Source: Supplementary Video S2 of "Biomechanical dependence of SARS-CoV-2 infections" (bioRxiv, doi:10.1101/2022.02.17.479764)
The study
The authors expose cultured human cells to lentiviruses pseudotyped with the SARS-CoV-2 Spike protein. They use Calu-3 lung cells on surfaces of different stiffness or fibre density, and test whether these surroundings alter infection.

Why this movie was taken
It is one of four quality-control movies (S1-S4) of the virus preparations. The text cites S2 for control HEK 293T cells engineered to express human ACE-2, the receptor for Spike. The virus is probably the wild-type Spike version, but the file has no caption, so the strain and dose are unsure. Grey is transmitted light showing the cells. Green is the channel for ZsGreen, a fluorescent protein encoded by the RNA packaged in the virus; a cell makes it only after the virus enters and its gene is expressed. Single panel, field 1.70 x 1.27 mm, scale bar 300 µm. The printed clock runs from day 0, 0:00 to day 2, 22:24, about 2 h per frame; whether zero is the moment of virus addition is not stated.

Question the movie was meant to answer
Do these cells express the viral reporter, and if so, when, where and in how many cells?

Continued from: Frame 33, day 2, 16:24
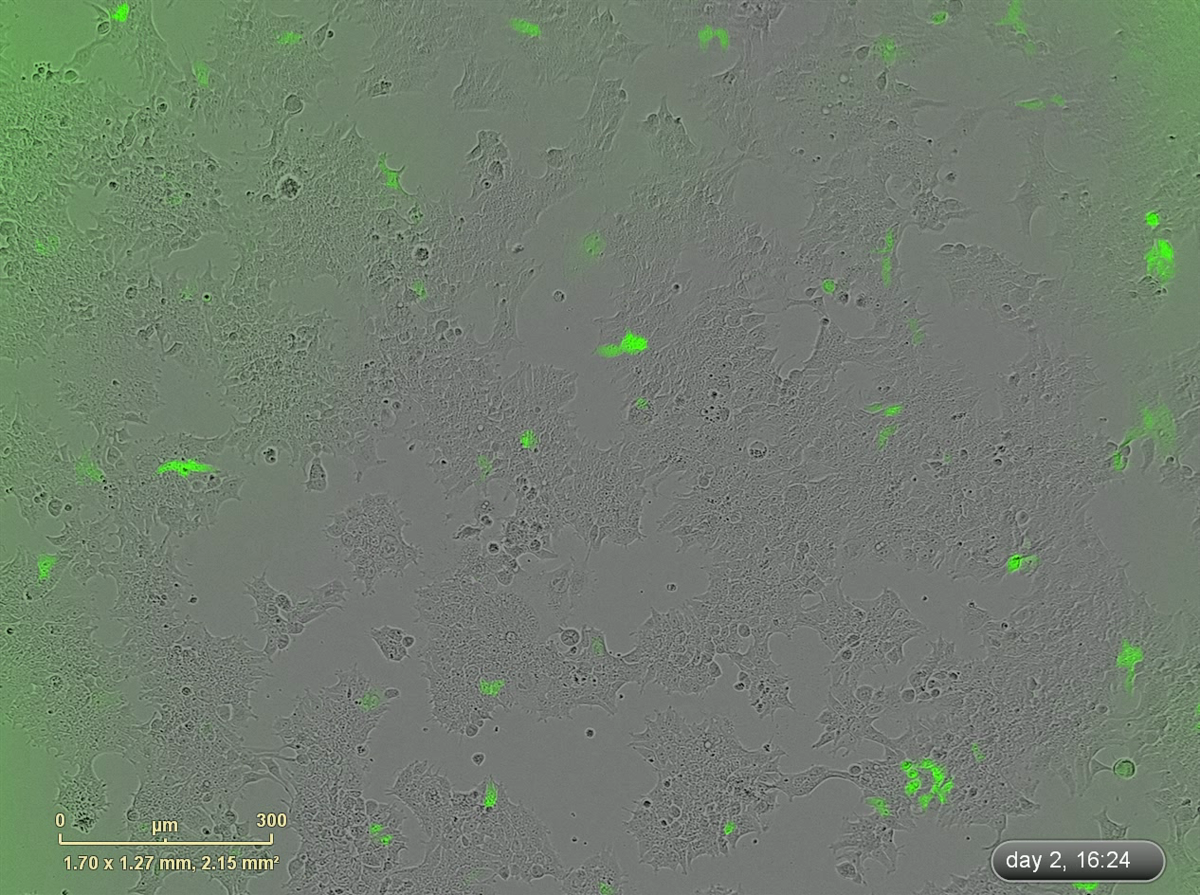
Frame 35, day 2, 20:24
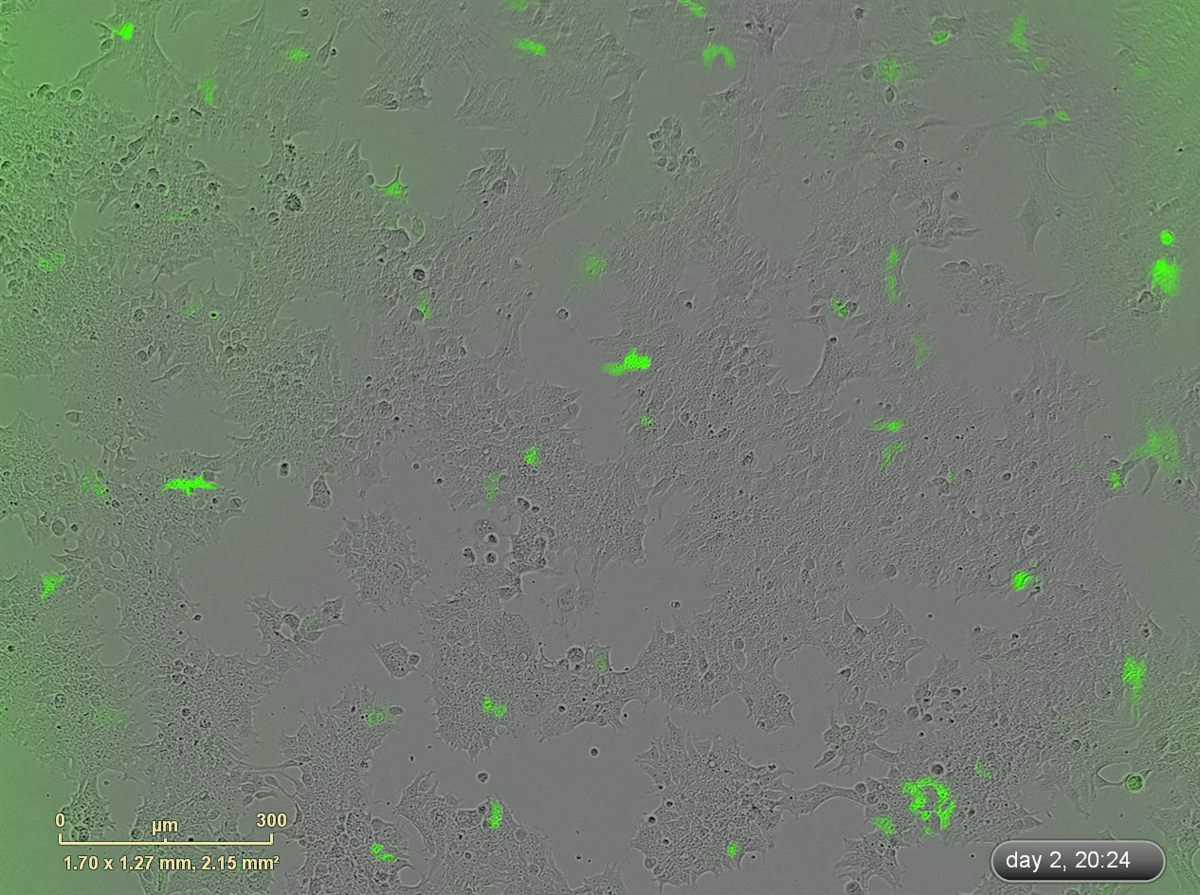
Division and death are now both visible, and weak onset has not stopped. Signals entering along the top came from a field shift, but very faint ZsGreen has also emerged in the small spiky island above and left of the lower-right ring, in a small island at the left and within the upper-left sheet, while the faint patch at lower left has strengthened. These probably reflect slow accumulation after earlier entry.

In the island below centre, a positive cell that was one broad patch has separated into two abutting bodies, probably daughters. The cell above the right-hand three-piece group, round since 6:00, now looks two-lobed, by division or shape change.

The weakly positive sphere at lower right kept its width of about 34 µm through 18:24 and is now slightly smaller, still uncleaved after some 12 hours. A dying cell is now more likely than stalled mitosis, but not certain. A reporter-negative granular sphere in the network has collapsed into a small dark clump, so death is not confined to positive cells and its cause stays open.

The ring persists, its two inner bodies rejoined to the outline, so rounding there was probably brief, with no sign of expanding fusion.

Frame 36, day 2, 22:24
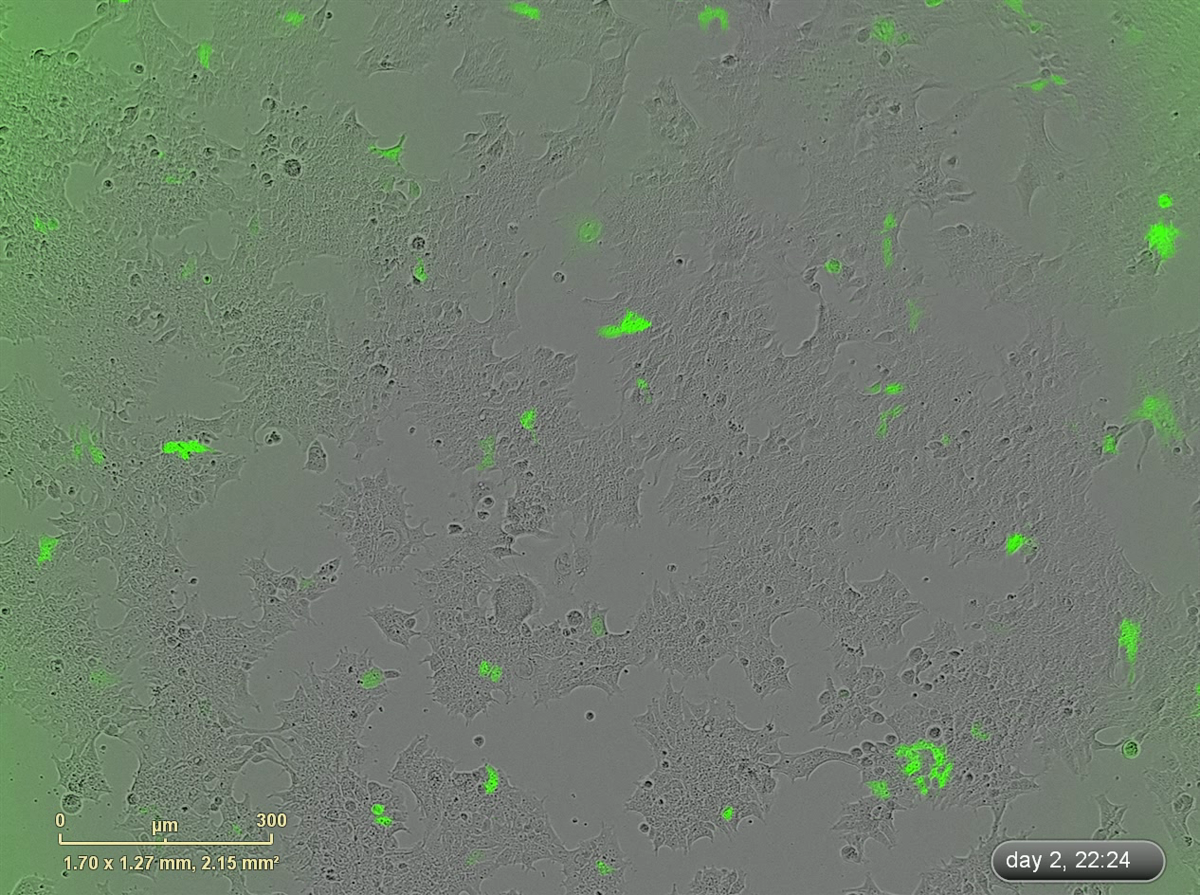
The culture ends still reshaping its cells, with a few weak ZsGreen starters brightening but no new wave; the extra signals along the bottom came in with the field shift. In the spiky island above and left of the ring, many cells have rounded together, as have several along the neck leading to the ring. Mitosis or loosened adhesion could explain this. The faint candidate there is now a small rounded body, and the faint cells at left and lower left have brightened too, supporting weak, late expression. The reverse happens near the top, where a cluster of rounded negative cells has flattened.

Below centre, the giant granular cell that domed and reflattened early on day 1 has drawn up again into a smooth negative dome about 60 µm wide. The size therefore belongs to a long-lived cell, probably polyploid or multinucleate, though its nuclei are not resolved. At the bottom, one positive patch that began to split during the day is two compact bodies, probably daughters. The tethered sphere has shrunk to about 25 µm and its ZsGreen is denser, which fits a dying cell. The ring persists.

These cells can therefore express the viral reporter, first visibly after about 10 to 16 h on the clock, in scattered sites that remain a small minority.

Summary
ACE-2 on these HEK 293T cells gives Spike-bearing particles a receptor. From other work, a cell becomes ZsGreen-positive only after membrane fusion, reverse transcription, usually integration, and viral gene expression. At day 0, 0:00 the cells were sparse and reporter-negative; they then spread, joined into islands and proliferated into a broad, incomplete sheet. The first faint signal came at about 10:00, and two cells were clear by 14:00 to 16:00. Scattered cells switched on one by one through day 1, reaching about a dozen clear sites by 12:00 and about thirty by 22:00. On day 2 onset slowed without stopping: faint new sites still appeared up to about 18:00. Total reporter kept rising, by about half between 4:00 and 12:00; the dip at 14:24 hit all positive cells at once and is an imaging change. Positive and negative cells alike rounded, respread and divided, and several positive cells became two neighbouring pieces, as expected if daughters share an integrated gene. A few cells, positive and negative, probably died. Most cells stayed negative to day 2, 22:24.

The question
Yes, these cells express the reporter. The movie answers when and where clearly, but how many only partly. Day 0, 0:00 shows no positive cell; 16:00 shows one positive cell in the branched island at the left and a positive pair at lower right. Day 2, 4:00 and 22:24 show many scattered single cells or small groups, without an expanding infection front. I estimate about 50 sites at the end, a small minority of the cells, but crowding, edge glow, field shifts and divided lineages prevent an exact count, and the total number of cells was not counted. Delay from infection is unknown because virus addition is not timed. This movie alone cannot show that ACE-2 is required, but in the companion movie that the study cites for cells lacking ACE-2 (S4), no clear positive cell appears over the same clock while the cells grow to near confluence.

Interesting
First, the lower-right group grew from one compact positive cell at day 0, 14:00 into two patches at 16:00, an arc on day 1 and a ring of separate bodies by day 2, 16:24. I favour a clone, because rounding followed by splitting was seen in it at least twice; neighbouring infections or a Spike-driven syncytium are less likely. Nuclear and membrane labels, with lineage barcodes in the vector, would test this.

Second, some cells brightened strongly while others stayed faint for a day or more. Integration site, copy number, unintegrated DNA or dilution by division could explain it. The difference is clear, and is probably larger than it looks because the brightest cell reaches the display limit. Single-cell tracking, provirus copy counts and an integrase inhibitor would separate these.

Third, a giant granular cell below centre, about 70 µm wide from the first frame, drew up into a dome early on day 1, flattened again, and domed once more at day 2, 22:24, always reporter-negative and without visible cleavage. A polyploid or multinucleate cell with failed divisions is my preferred reading; a tight knot of cells is possible. Being large at time zero, it is not explained by late infection. DNA staining, membrane label and confocal sections would tell.

